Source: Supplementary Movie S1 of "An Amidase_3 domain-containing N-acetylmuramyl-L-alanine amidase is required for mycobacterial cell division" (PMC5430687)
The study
The authors delete ami1 (MSMEG_6281), the gene for an enzyme that cuts peptidoglycan in the cell wall, in the rod-shaped bacterium Mycobacterium smegmatis, and use microscopy and cell wall chemistry to ask what the enzyme does in growth and division.

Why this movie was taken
It is the wild-type reference (strain mc2 155, ami1 intact, no drug treatment) for comparison with the deletion mutant, which is filmed separately. Bacteria were seeded in a microfluidic device with Middlebrook 7H9 medium flowing through and imaged with a 100x objective. Single greyscale panel; no fluorescent marker or stain is described for this movie. The red clock reads hours:minutes, from 00:00 to 21:00; 85 frames, which fits one every 15 min. Red scale bar 5 µm. The paper does not identify the irregular bright-edged object beside the rod in the first frame, or the small dark dots.

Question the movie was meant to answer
How do wild-type cells grow and divide over time, what shape do they keep, and where on the cell does new growth appear?

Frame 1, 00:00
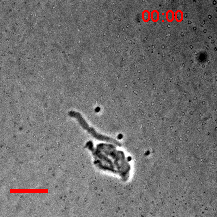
The founder is a *Mycobacterium smegmatis* rod, enclosed by a membrane, a peptidoglycan mesh, arabinogalactan and an outer mycolic acid layer. From other work, mycobacteria do not insert new wall along their sides as *E. coli* does. Wag31 (DivIVA) gathers synthesis enzymes near the tips, so the rod lengthens at its poles, faster at the old pole than at the one made by the last division. Division needs an FtsZ-guided septum, then hydrolases that cut the peptidoglycan still joining the daughters. Ami1, an amidase that trims stem peptides from glycan strands, is one candidate for that cutting. With ami1 intact, this cell sets the normal standard for growth sites, rod shape and separation.

At time zero the rod is roughly 8 µm long and under 1 µm wide, long for a newborn, so it is probably well into its cycle or already two unseparated cells. It bends gently, and a slight step in outline near the middle could be a septum or an old wall scar; without a membrane or wall label, this phase-type contrast cannot decide. No branch or bulge is evident. One end is thin and pale beside the unidentified object, which may be a clump or debris, so that pole is hard to place. Growth cannot be judged from one frame.

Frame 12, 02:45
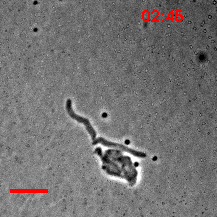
The founder has elongated and now appears as two rods meeting end to end, with their outer poles pushing apart. The faint step seen at the start sharpens into a notch by about 01:00, an angled joint by 01:30, and an offset corner with overlapping ends by 02:45, so it was probably a division site rather than an old scar. The kink suggests the shared outer wall has broken on one side, as in mycobacterial V-snapping, after hydrolases weakened the septal wall. Ami1 could contribute, but wild type alone cannot show that, and a remaining wall link cannot be excluded.

Combined length rises from about 8 to roughly 14 µm. In the cell away from the clump, a bend serves as a landmark: wall beyond it lengthens from about 1 to 4 µm, while wall between it and the joint gains little, supporting tip growth at the old pole. The sister's outer pole also advances past the neighbouring dots, though its pale start makes its gain less certain. Width stays nearly constant, without branches.

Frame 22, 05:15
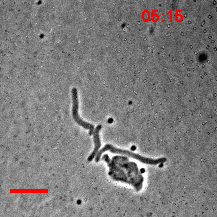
The rod away from the clump has divided again, and the poles made by both divisions are growing. Its bend, used earlier as a passive landmark, now proves to be the division site: it sharpens to a kink by 04:00, and by 04:30 the daughters are offset. Hydrolysis of the septal wall followed by rupture on one side probably explains this second snap. The daughter holding the old pole is longer, about 7 versus 5 µm, as expected if the old pole grows faster.

New poles slide past each other, so the forked outlines are neighbouring cells, not branches. The undivided sister lengthens from about 6.5 to 10.5 µm. Its old pole advances roughly 2 µm relative to the dots, curving beside one that may deflect it, while wall beyond its inner bend grows from under 1 to about 2.4 µm. Growth is thus bipolar here; its septum, if any, is unresolved.

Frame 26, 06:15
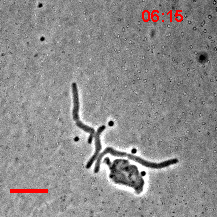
All three rods keep elongating from both ends while their older side walls barely lengthen, which strengthens the case for bipolar tip growth. Measured against the settled dots, the undivided sister's old pole advances about 1.5 µm and its other pole about 1.1 µm, taking the cell to nearly 13 µm. The upper daughter gains roughly 1 µm at its old pole and slightly less at its newest pole, yet the wall between its two bends stays near 2.3 µm. The middle daughter gains about 0.6 µm at each end, so the old-pole advantage is modest here. Corners persist because established wall is remodelled little, and tips pass one another rather than branch.

The long sister now shows a faint pale, slightly offset notch near midcell, about 6 µm from its inner pole. It is probably a septum or the start of separation, but it is clear only in this frame and the halves remain aligned, so no snap has occurred. The dot beside its old pole has gone, but the curve persists, fitting either wall shaped earlier by that obstacle or intrinsic curvature.

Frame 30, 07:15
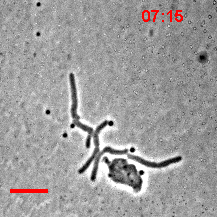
The long sister and the upper daughter both divide, giving five cells. In the long sister, the notch seen at 06:15 was indeed a division site: its halves stay aligned through 06:45, are offset by 07:00 and show a gap by 07:15. That abruptness fits slow septal hydrolysis ending in mechanical rupture, though Ami1's share remains unknown. The products are similar, each about 7 µm.

The upper daughter's outer bend develops a step at 07:00 and a clear offset with a projecting corner by 07:15, about 2.5 to 3 h after its previous snap. So that bend was not just persistent old wall. The daughter keeping the old pole is again longer, about 6 versus 5 µm, though a wall link may remain.

Growth continues at the tips. The middle cell's older pole gains about 1.2 µm and its newer pole 0.8 µm. The long sister reverses this order, about 1.2 µm at its inner pole against roughly 0.5 µm at its old pole, so old-pole dominance is not constant.

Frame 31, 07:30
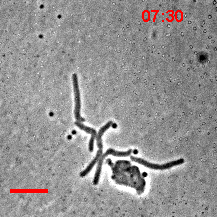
The two latest divisions are opening further, while the other cells add only a little wall. At the upper division, the new poles now project past each other on opposite sides of the joint, each by about 0.3 µm more than at 07:15 once the drift of the whole field is removed. The dot beside this joint shifts about 0.6 µm, so a swinging pole may have pushed it, though flow could also have moved it. In the long sister's progeny, the gap widens slightly and the inner daughter's new tip turns away from its sibling. This supports separation, but a thin residual wall link cannot be excluded at either joint.

Both changes probably reflect release of mechanical stress after septal wall cutting, with some early new-pole growth. That growth cannot yet be separated from sliding. The middle cell's two poles advance about 0.2–0.3 µm, near their earlier rate. Cell width is unchanged, and the crossed outlines at the upper joint are adjoining cell ends, not a branch.

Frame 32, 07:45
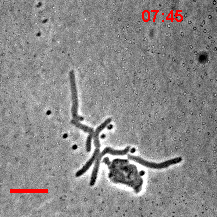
The colony is in a growth phase, with wall still added mainly at the tips. With the common drift of the clump and its attached dot removed, the middle cell's two poles advance about 0.3 and 0.4 µm, and the inner daughter's lower pole about 0.35 µm. The top daughter's old pole gains only about 0.2 µm and the outermost cell's almost none, though differences this small over 15 min are near measurement error.

At the inner joint the inner daughter's new tip turns a further 0.2–0.3 µm outward, probably still relaxing after septal rupture. The upper joint barely changes, so most of its visible opening came by 07:30.

The middle cell has a slight step near midcell, perhaps an early septum, but a slight focus shift makes this uncertain. Several free dots have moved 1 µm or more without a pole pushing them, so flow is now the likelier cause of the dot movement noted at 07:30.

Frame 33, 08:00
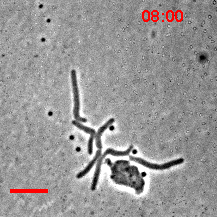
The middle cell now looks close to dividing, or already dividing. The faint midcell step at 07:45 has become a slight sideways offset with a pale notch, leaving two parts of roughly 4.5 µm each. Septal hydrolysis has probably begun to free the shared wall. The focus is also sharper here, and the halves stay nearly aligned, so a completed snap is not shown.

At the upper joint, the top daughter's new pole extends about 0.3 µm further after drift is removed. A clear gap separates it from its sibling, so these are two cell ends, not a branch. It projects sharply from the older wall, and that corner persists as the tip moves on. The knob beside this joint in recent frames may have been this tip rather than a dot.

Growth is uneven: the inner daughter's lower pole gains about 0.4 µm and its new tip moves 0.3 µm further outward, while the outermost cell barely changes.

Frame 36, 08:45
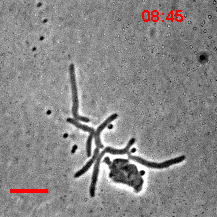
The middle cell has now separated, making six cells. The notch seen at 08:00 was indeed a division site: the halves become more clearly offset by 08:30, and by 08:45 the upper daughter's new end projects past its sibling. This sideways opening fits septal hydrolysis followed by one-sided rupture, about 4 h after the cell's own birth, though a wall link may remain.

New poles from the earlier round are now clearly elongating. After drift is removed, the inner daughter's new tip advances about 0.8 µm and changes from pale and thin to full rod contrast, so this is more than post-rupture sliding. Both new tips at the upper joint gain about 0.5–0.6 µm while the corner behind them persists, supporting tip growth over established wall.

Pole activity is uneven. The inner daughter's lower pole gains about 1 µm, whereas the outermost cell gains about 0.4 µm at its old pole. Its new end did not advance until 08:30, and only at 08:45 does a faint extension of about 0.2–0.3 µm turn up toward its sibling's bend. Sibling new poles may therefore start growing at different times.

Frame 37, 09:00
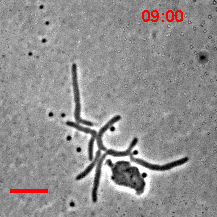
The colony is still elongating at its tips, with no new division, and the middle cell's two daughters are settling into separate cells. With drift removed, the upper daughter's new end moves roughly 0.2–0.4 µm past its sibling and now touches the inner daughter's bend. That could be continued opening after septal rupture or the first wall added at the new pole. The inner daughter's bend shifts away by about 0.2 µm, as if pushed, but that is close to measurement error. The junction is therefore three cell ends and sides crowded together, not branching.

Both new poles at the older upper joint advance a further 0.3–0.4 µm, and the top daughter's old pole now matches them. The inner daughter gains about 0.4 µm at its lower pole and 0.3 µm at its new tip, so it remains clearly bipolar. Its outermost sister gains perhaps 0.2 µm at the old pole, while its pale new end creeps a further 0.3–0.4 µm up toward the inner daughter's bend. This second small step in the same direction supports real new-pole growth, which began later here than in its sibling.

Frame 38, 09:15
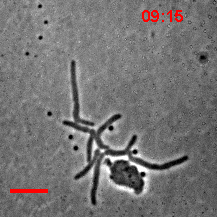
The middle cell's upper daughter now has its new end clear of the crowd, so its separation from its sibling is well advanced. After drift is removed, that end lies about 0.5 µm further out, along the inner daughter's bend, with a brighter gap to the lower daughter. The bend again shifts away by about 0.2 µm, supporting the earlier idea that it is being pushed. This is probably early new-pole growth plus some continued opening. The lower daughter's outer pole barely moves, while the upper daughter's gains about 0.35 µm.

Elsewhere tips keep extending: about 0.5 µm at the inner daughter's lower pole, 0.3–0.4 µm at both new poles of the upper joint, and 0.2 µm at the outermost cell's old pole. The outermost cell's pale new end now reaches its sibling's bend, roughly 0.8 µm beyond where it stood at 08:30, so this pole has left its lag.

The inner daughter's bend now looks paler and narrower, and the bend in the top daughter's sibling shows a small step. Either could be a septum beginning to separate, but crowding and contact could produce the same outlines, so I count no new division.

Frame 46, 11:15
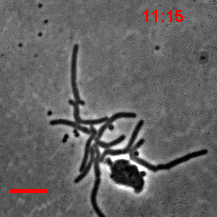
The colony enters another round of division, and pale or stepped regions suspected at 09:15 prove to be division sites. The inner daughter splits at its narrowed bend: one new end hooks beside the clump while the other rises past the bend. The top daughter's sibling also appears to separate at its step. On the top daughter, a midcell step near 10:15–10:30 becomes two short projections on opposite sides by 11:15. They are probably two new poles sliding past each other, about 3 h after birth, although attached particles could look similar. That suggests about nine cells, though crowding makes the count uncertain.

The outermost cell's late-starting new end keeps elongating: it slides along its sibling's bend, emerges beyond it around 09:45–10:00 and then projects roughly 2 µm. Its start about 1.5 h after division, later than its sibling's, fits delayed new-pole activation; in other work the polar scaffold Wag31 builds up at new poles over a few hours before fast growth begins (PMC6978421). Its old pole gains about 2.6 µm, and its midcell bend sharpens, possibly at a septum. Persistent corners and steady width still favour tip growth over branching.

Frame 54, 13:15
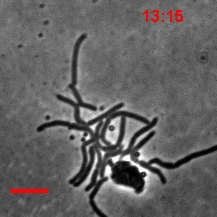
The colony goes through another burst of divisions, and several new tips now grow against neighbouring cells. The outermost cell splits at its sharpened bend by 12:00, almost 5 h after birth. The inner daughter's lower product becomes offset by 12:15, and the product beside the clump by 12:30. Septal hydrolysis followed by wall rupture probably explains these sideways offsets, though Ami1's role remains untested here.

The paired projections on the top daughter each lengthen from about 1 to 2.5 µm, ruling out attached particles. They are two new poles growing past each other, with the X marking a crossing. The upper of these two cells develops another step around 12:30–13:15, a possible early division; the count is now at least twelve.

Where the inner daughter's upper tip meets the arched cell, its further growth turns outward and a kink forms behind it, probably through contact forces. The top old pole gains about 1.7 µm and curves without visible contact, so neighbours do not explain every bend. Width remains steady.

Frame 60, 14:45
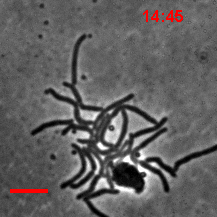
The colony goes through another wave of divisions, mostly at bends, which again prove to be division sites. The rod curving below the clump splits by 13:45, and its inner daughter then swings about the joint while lengthening from about 3.3 to 4.6 µm. The outward-pointing rod beside the X separates at its step around 14:00–14:15. By 14:45 the paired rods' inner bend and the kink of the rod leaving the field have also opened into offset ends. A further corner near the arched cell is a probable division, giving at least sixteen cells. Sideways opening still fits septal hydrolysis followed by rupture.

The suspected division above the X is confirmed: the lower daughter's new pole projects about 1.1 µm. Its upper sister shows no lasting advance at either pole, although its old pole had recently gained 1.7 µm, so even an old pole can pause. Its contrast is unchanged, giving no sign of lysis. Free tips elsewhere gain about 1–1.7 µm at steady width; one arm of the X meets a neighbour and gains about 0.9 µm.

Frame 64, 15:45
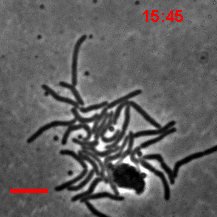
Divisions continue, mainly in the older, bent middles of cells, while free tips keep adding wall. The two cells crossing at the X each separate at their bend by 15:30, so the four arms now belong to four cells and the right arm swings free by 15:45. In the crowded centre, the looped cell opens along its inner side by 15:30, leaving a curled daughter. With several less certain splits, the colony has at least nineteen cells. Septal hydrolysis followed by release of bending stress probably explains the sudden realignments, though Ami1's part remains untested here.

Free poles around the edge mostly advance about 1.1–1.2 µm, and one new tip in the paired rods gains roughly 1.6 µm at steady width. The topmost cell still shows no measurable growth at either end, for at least an hour more. It keeps its shape and contrast, so it has not visibly lysed, but dormancy, injury and death cannot be distinguished. Its continued stasis beside growing sisters argues against a colony-wide nutrient shortage.

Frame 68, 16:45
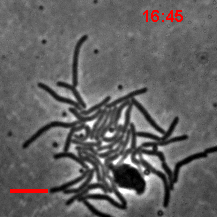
The colony keeps growing around its edge while its centre packs tighter. Free poles mostly advance 0.6–1.1 µm at steady width. The rod leaving the field develops a stepped outline by 16:30–16:45, probably a new division. At the crossing beside the tip of the arched cell, on the far side of the colony from the X, one short arm swings steeply between 16:15 and 16:30, as expected if septal rupture released bending stress, though a push from its lengthening neighbour could contribute.

Beside the clump, a lower pole extends about 1.9 µm, partly perhaps by sliding, and meets the bottom rod, whose end bends down with it. Contact is therefore probably shaping this V. Interior cells fill the remaining gaps and form parallel stacks, while the open curl collapses. Their paler contrast probably reflects crowding or overlap rather than lysis, and divisions there cannot be counted reliably.

The topmost cell still adds no measurable length and only shifts slightly as a whole. Its growth was last evident at about 13:15, so the arrest has now lasted roughly three and a half hours.

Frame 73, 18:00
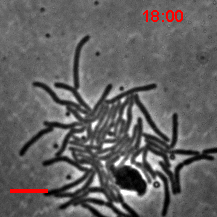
The colony passes through another set of divisions around its edge, and the new poles quickly start to extend. The stepped rod leaving the field had indeed begun dividing by 16:45: its halves are clearly offset by 17:30. The long leftmost rod splits at its bend by 17:15, and one new pole then slides about 1 µm past its sibling. Two rods beside the clump also open into offset ends by 17:45, consistent with septal hydrolysis followed by rupture.

Most measurable free poles gain roughly 1–1.3 µm at steady width, so peripheral growth has not clearly slowed. At the crossing beside the arched cell, the other projecting arm swings level around 17:30 while the rods behind it become parallel, probably through growth pressure and their release from siblings. A pale tip pushes along the clump, and the particle ahead of it moves away, perhaps pushed too.

Interior cells pack more tightly and cannot be counted. The topmost cell shows no convincing growth, extending its arrest to nearly five hours.

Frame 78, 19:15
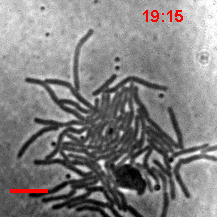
The topmost cell has started growing again. Its outer tip is moving by 18:15 and then advances steadily by about 0.9 µm against the settled dots, and its other end shifts outward slightly. The stasis of nearly five hours was therefore a reversible pause, and the cell was not dead. What held it back is not visible. Its paler look at 19:15 accompanies a field-wide brightness and focus change, so it is not evidence of lysis.

Most measurable free poles gain 1.1–1.3 µm at steady width, so edge growth has not slowed. By 19:00 a rod above the packed centre divides, and its outer half swings across the neighbouring tips. A long rod beneath the colony probably splits by 19:15, showing an offset.

Growth pressure increasingly shapes the colony. The interior stack fills gaps and probably pushes up the rod lying over it, sharpening its bend, though a septum there is possible. At the right corner, several rods swing together around 18:45 and a parallel pair opens by 19:00, probably through crowding and mechanical release.

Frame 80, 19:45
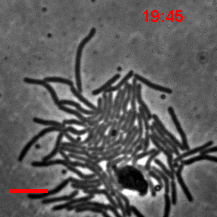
The colony enters another cluster of divisions, with sharp bends in outer rods opening into separate ends. The rod over the interior stack bends more sharply by 19:30 and splits there by 19:45, confirming the septum suspected at 19:15. One new end swings about 0.9 µm upward after drift is removed, too abruptly for tip growth alone. Septal hydrolysis followed by rupture probably released bending stress, helped by the growing stack pushing from beneath.

In the right-hand bundle, an outer rod kinks and then opens, with a new end projecting beside its sibling. The nearby V-shaped rod and one or two arched cells on the left probably split at their corners too, though crossing could mimic some of these gaps.

Most measurable free poles gain 0.3–0.6 µm in half an hour, so edge growth continues. The topmost cell adds about 0.35 µm at its outer tip and perhaps 0.2 µm at the other end, supporting recovery from its pause. Its normal contrast returns with focus, confirming that its paleness was not lysis.

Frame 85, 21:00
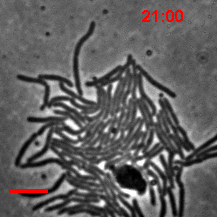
The colony ends the movie still growing and dividing, with rods increasingly aligned by crowding. On the upper left, the arched cell's corner opens into two clear ends that slide past each other by 20:30–21:00, and the kinked rod below it swings free of its neighbour. This supports the splits suspected at 19:45, with rupture after septal hydrolysis still the likely mechanism. The outer arc on the left shows a fresh step by 21:00, perhaps a new septum.

Most free poles gain roughly 0.7–1.5 µm at steady width, and three meet around a gap on the left. The end at the apex of the stack rises about 1.8 µm, only slightly more than free tips gain, so tip growth may explain most of it. A whole rod lying across the stack also shifts sideways by roughly 0.8 µm, which tip growth cannot do, so growth beneath probably lifts it. The lower V-shaped rod swings between 20:30 and 20:45, and the outer right rod closes against its bundle.

The topmost cell adds about 0.6–0.7 µm at each end, so its recovery is bipolar. Throughout, wild-type rods kept uniform width, grew mainly at their tips and separated without confirmed branching; Ami1's own role needs the mutant.

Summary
Mycobacteria lengthen by adding wall near their poles, guided in other work by Wag31, and divide by building a septum whose wall must then be cut. One founder, or an unseparated pair, became two rods by 02:45, three by about 04:30, five by 07:15 and six by 08:45. Total cell length rose from about 14 µm at 02:45 to 22 µm at 05:15 and 33 µm at 07:15, doubling about every 3.5 h. There were at least sixteen cells by 14:45; later crowding prevented reliable counts. Separations often appeared as a midcell step or notch, then a sideways offset within 15–60 min. This fits septal hydrolysis followed by one-sided rupture; in other work the snap itself takes about 10 ms (PMC4999543), so these frames show only its outcome. Measured births and divisions were roughly 2.5–5 h apart, so divisions lost synchrony. Free tips advanced mostly 0.6–1.5 µm per hour while older side wall barely lengthened. From about 12:00, contact turned tips and bent rods; from 16:45 the centre packed into parallel stacks. The edge was still growing and dividing at 21:00, so no colony-wide arrest was evident.

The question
The movie answers it partly. Shape is clear: rods keep a nearly uniform width, often bent, with no confirmed bulge or branch (00:00, 07:30, 21:00). Forks and X shapes that could be resolved were crossing or sliding neighbours, unlike the companion mutant movie, where side branches grow from the flank of an undivided rod. Division by midcell separation, often with abrupt sideways opening, is also clear (02:45, 07:15, 15:45). Polar growth is well supported by fixed bends and settled dots: 05:15–06:15 shows both ends advancing, and 07:30–09:15 shows new poles extending beyond persistent corners. Without a wall label, the exact insertion zone is inferred. Old-pole dominance was inconsistent, and crowding hides the interior late. Ami1's role cannot be judged from wild type alone.

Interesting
1. Sister poles started growing at different times. After the 07:15 division, the inner daughter's new tip was extending by about 08:00, while its sister's began only around 08:45 and emerged past the neighbouring bend near 10:00. Other work finds a variable new-pole lag, averaging 2.9 h, during which Wag31 accumulates (PMC6978421); both lags here look shorter. Confidence is moderate, as this is one pair and the true moment of septation is unseen; fluorescent D-amino acid pulses with Wag31-GFP across many pairs would test it.

2. Bends repeatedly became division sites (04:00–04:30, 07:00–07:15, 12:00–14:45), though nearly straight places also split (the long sister at 07:15, the top daughter near 10:30). A corner may simply mark old wall that polar growth leaves near midcell, or curvature may help place the septum; some late sharpening may itself be early separation. The association is fairly sure, the cause is not; FtsZ imaging in cells grown straight or bent in microchannels could separate these.

3. The topmost cell stopped growing for nearly five hours (roughly 13:15–18:00), then resumed at both ends. This could be stress, damage repair or a dormancy-like state. The pause is fairly certain, its cause unknown; membrane-potential and ATP reporters in many lineages would help.

